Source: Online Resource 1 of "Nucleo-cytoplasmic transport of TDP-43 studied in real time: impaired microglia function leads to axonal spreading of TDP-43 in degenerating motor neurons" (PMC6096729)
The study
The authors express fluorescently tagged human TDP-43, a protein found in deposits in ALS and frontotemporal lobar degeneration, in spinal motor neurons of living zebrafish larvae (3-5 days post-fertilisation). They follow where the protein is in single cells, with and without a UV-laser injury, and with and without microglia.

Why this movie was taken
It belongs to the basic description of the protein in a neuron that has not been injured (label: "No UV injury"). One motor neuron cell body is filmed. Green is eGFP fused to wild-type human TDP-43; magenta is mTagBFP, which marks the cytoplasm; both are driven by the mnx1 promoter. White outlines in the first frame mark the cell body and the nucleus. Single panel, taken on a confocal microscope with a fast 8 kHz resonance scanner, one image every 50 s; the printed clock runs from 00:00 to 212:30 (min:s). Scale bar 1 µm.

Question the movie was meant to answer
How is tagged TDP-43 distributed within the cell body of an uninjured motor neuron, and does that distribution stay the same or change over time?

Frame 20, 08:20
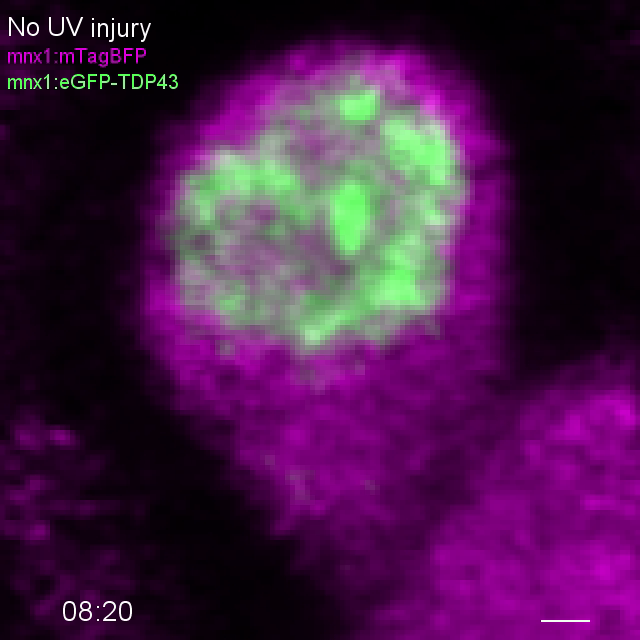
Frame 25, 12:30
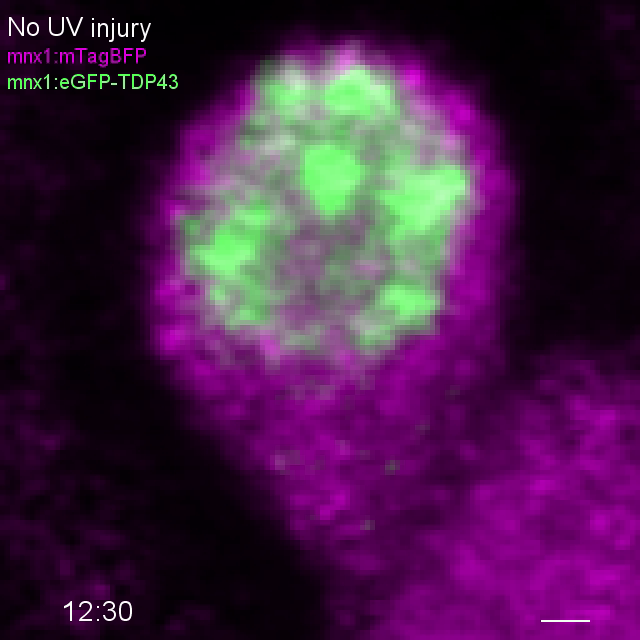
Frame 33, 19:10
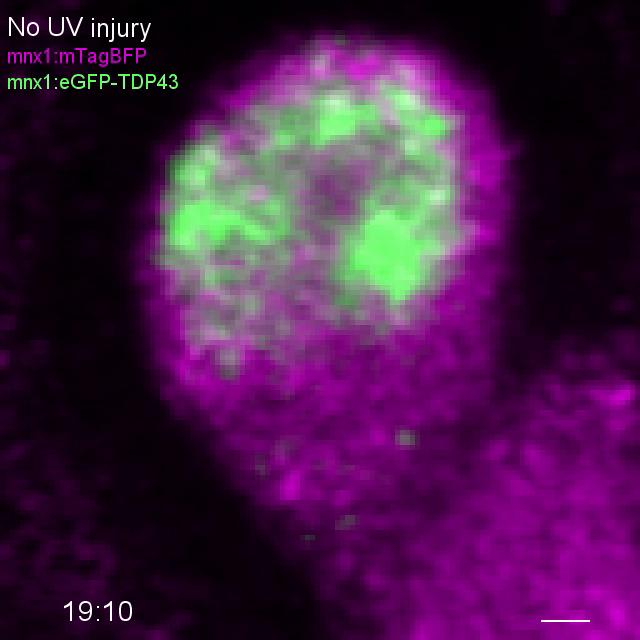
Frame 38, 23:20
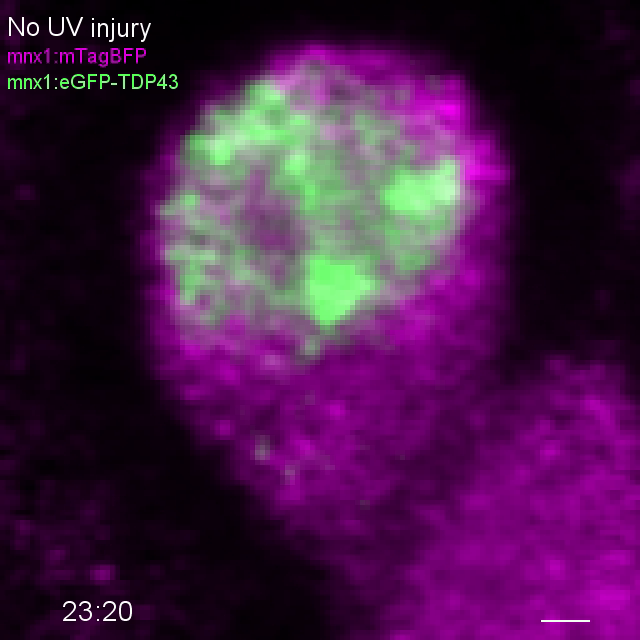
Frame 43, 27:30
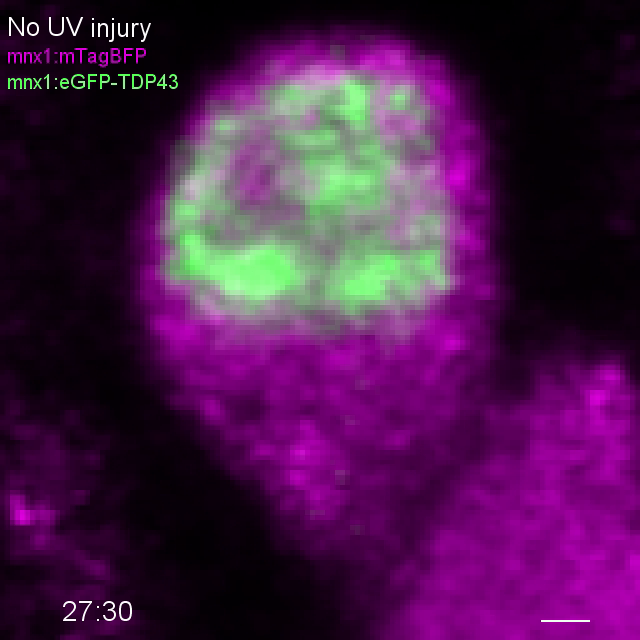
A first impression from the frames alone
The nucleus of a post-mitotic spinal motor neuron rocks, then makes more than a full turn inside a stationary cell body. Seen: TDP-43 bodies move along the nuclear rim together while the tapered cytoplasm and the neighbouring cell keep their orientation. The motion is counterclockwise to about 14 min, clockwise to 27 min, counterclockwise to about 45 min, then mostly clockwise with brief reversals. Known: motor-driven nuclear rotation is described in cultured cells and migrating neurons. Inference: the switch from back-and-forth rocking to net turning suggests opposing motor teams on the envelope whose balance shifts. The background does not mention rotation, and it means that much apparent TDP-43 redistribution is nuclear transport. This neuron has no reason in the background to be migrating, so the function is unclear. Overexpression or imaging stress could contribute.

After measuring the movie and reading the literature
A resting neuron's nucleus rocks, then turns round
In one filmed motor neuron of a living zebrafish, the TDP-43 pattern in the nucleus swings back and forth and then turns by roughly three-quarters to one revolution over an hour and a half while the cell around it stays still, so part of the movement attributed to TDP-43 clumps is probably the nucleus carrying them.

The turning was measured in one uninjured neuron, and no label other than TDP-43 could confirm it. A chromatin or lamina marker is the missing test; the cytoplasmic dye, which also fills the nucleus, showed no co-rotation and looked like noise.

With that said, the pattern is plain. Around the nuclear rim the bright TDP-43 bodies trace parallel slanted lines in time: counterclockwise from about 5 to 14 min, clockwise to about 28, a pause, counterclockwise to about 45, small rocking to 71, then mostly clockwise to about 157 min. The first reader's directions and times hold.

Does the nucleus turn, or only its bodies? Angular steps in the inner disc and at the rim agree, with slope 1.02 and r 0.67 against a null of 0.14. That is how a solid body moves, although large bodies may contribute to both rings. With the tracked body masked, the remaining texture turned with it in three of nine tracks; two were mixed and four failed, apparently because the tracker jumped between bodies. Opposite sectors agree at short lags but not at the longest. The cell outline and neighbour turn only 15 degrees in three and a half hours.

More than a full turn is not shown. One body is followed for 280 degrees, and image correlation gives about 280-355 degrees for the run. A larger sum needs tracks joined across 87-94 min, when one body crossed the nuclear face while another stayed near the bottom. A tilted axis or a body moving alone would both do this. The nuclear outline stays mostly fixed, so the nucleus would have to slide within a moulded space.

Three UV-injured neurons in the other movies show almost no turning, but they are different cells with no time-lapse before injury.

The source paper calls the bodies motile and sees droplet-like joining and parting. I found no mention of rotation. Its Fig. 2 appears to be frames 96-101, the first minutes of the long clockwise run. Merging is visible there, but part of the arrowed movement is shared turning.

Nuclear rotation is known in migrating granule neurons in culture, and is reduced without functional Nesprin-2 (review). From memory it is also known in cultured post-mitotic neurons. What remains new is the setting, in one cell. Opposing motors, and a shift in their balance, are guesses that this movie cannot test. The practical message is that motion of nuclear bodies should be corrected for possible nuclear rotation.

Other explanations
1) TDP-43 bodies travel along the envelope, singly or together, while chromatin stays still: about 0.15. For: one body crosses the disc at 87-94 min while another stays; fixed nuclear outline; several masked-body tracks do not beat zero rotation; large bodies could leak into the inner ring. Against: inner and rim steps equal; A1, C3 and D masked texture. Test needed, not possible here: histone or lamin label.
2) Whole-cell rotation, specimen motion or stage drift: below 0.02. Outline and neighbour turn 15 deg slowly while nuclear pattern reverses.
3) Droplets merging and parting as the main cause (the paper's reading): about 0.05. Merging is seen (frames 97-99) and coexists, but does not predict a shared angular step.
4) Focus change or tumbling: does not give 280 deg of rim travel but may explain 87-94 min. Whether the movie is one plane or a projection is not stated in what I read.
5) Splice, display or code artefact: about 0.02. Repeats only in frames 1-10; similar code gives near-zero steps in Online Resources 4 and 6, though those images are strongly displayed and contain repeated frames.
6) Cause by overexpression or light stress: not testable. Cytoplasmic green above display floor rises from 1% to 15% of the lower soma, mostly late; rocking is already present at 5 min.

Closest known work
Nearest opened: PMC11310688 (passages): nuclear rotation over 10 deg timed in migrating mouse cerebellar granule cells in culture, lower in Nesprin-2 mutants; cites Wu et al. 2018 for kinesin-1 causing rotation. Same: rotation of a neuronal nucleus. Differs: young migrating neurons in culture with perturbation; here one motor neuron in a living larva, not seen migrating, no perturbation.
PMC7080992 (passages): review, 'the nucleus undergoes frequent rotation during migration of cerebellar granule cells'. Same differences.
PMC6096729 (source, opened): same movie, read as granule motility.
From memory, not opened: De Boni and colleagues on nuclear rotation in cultured post-mitotic neurons; Levy and Holzbaur on dynein in fibroblasts. If right, rotation without migration is already known in culture.
Left as new: only the setting (in vivo, apparently settled motor neuron), n = 1. Ten searches returned mostly off-topic papers, so absence is weak evidence.

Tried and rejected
Sector agreement: opposite sectors r 0.12, 0.55, 0.34 (lag 1), 0.23, 0.51, 0.49 (lag 2), but -0.20, 0.10, 0.21 (lag 3); this is against rigidity at lag 3, possibly because the search window is narrow. mTagBFP as nuclear marker: no co-rotation found; same-frame green-magenta angular correlation 0.04. Masked-body test failed as run for A2, A3, B and D2, tracks dropped afterwards. Inner-ring total rejected as jumpy. Joining tracks across 87-94 min to claim more than one turn: rejected. Loss of rotation after UV: not testable.

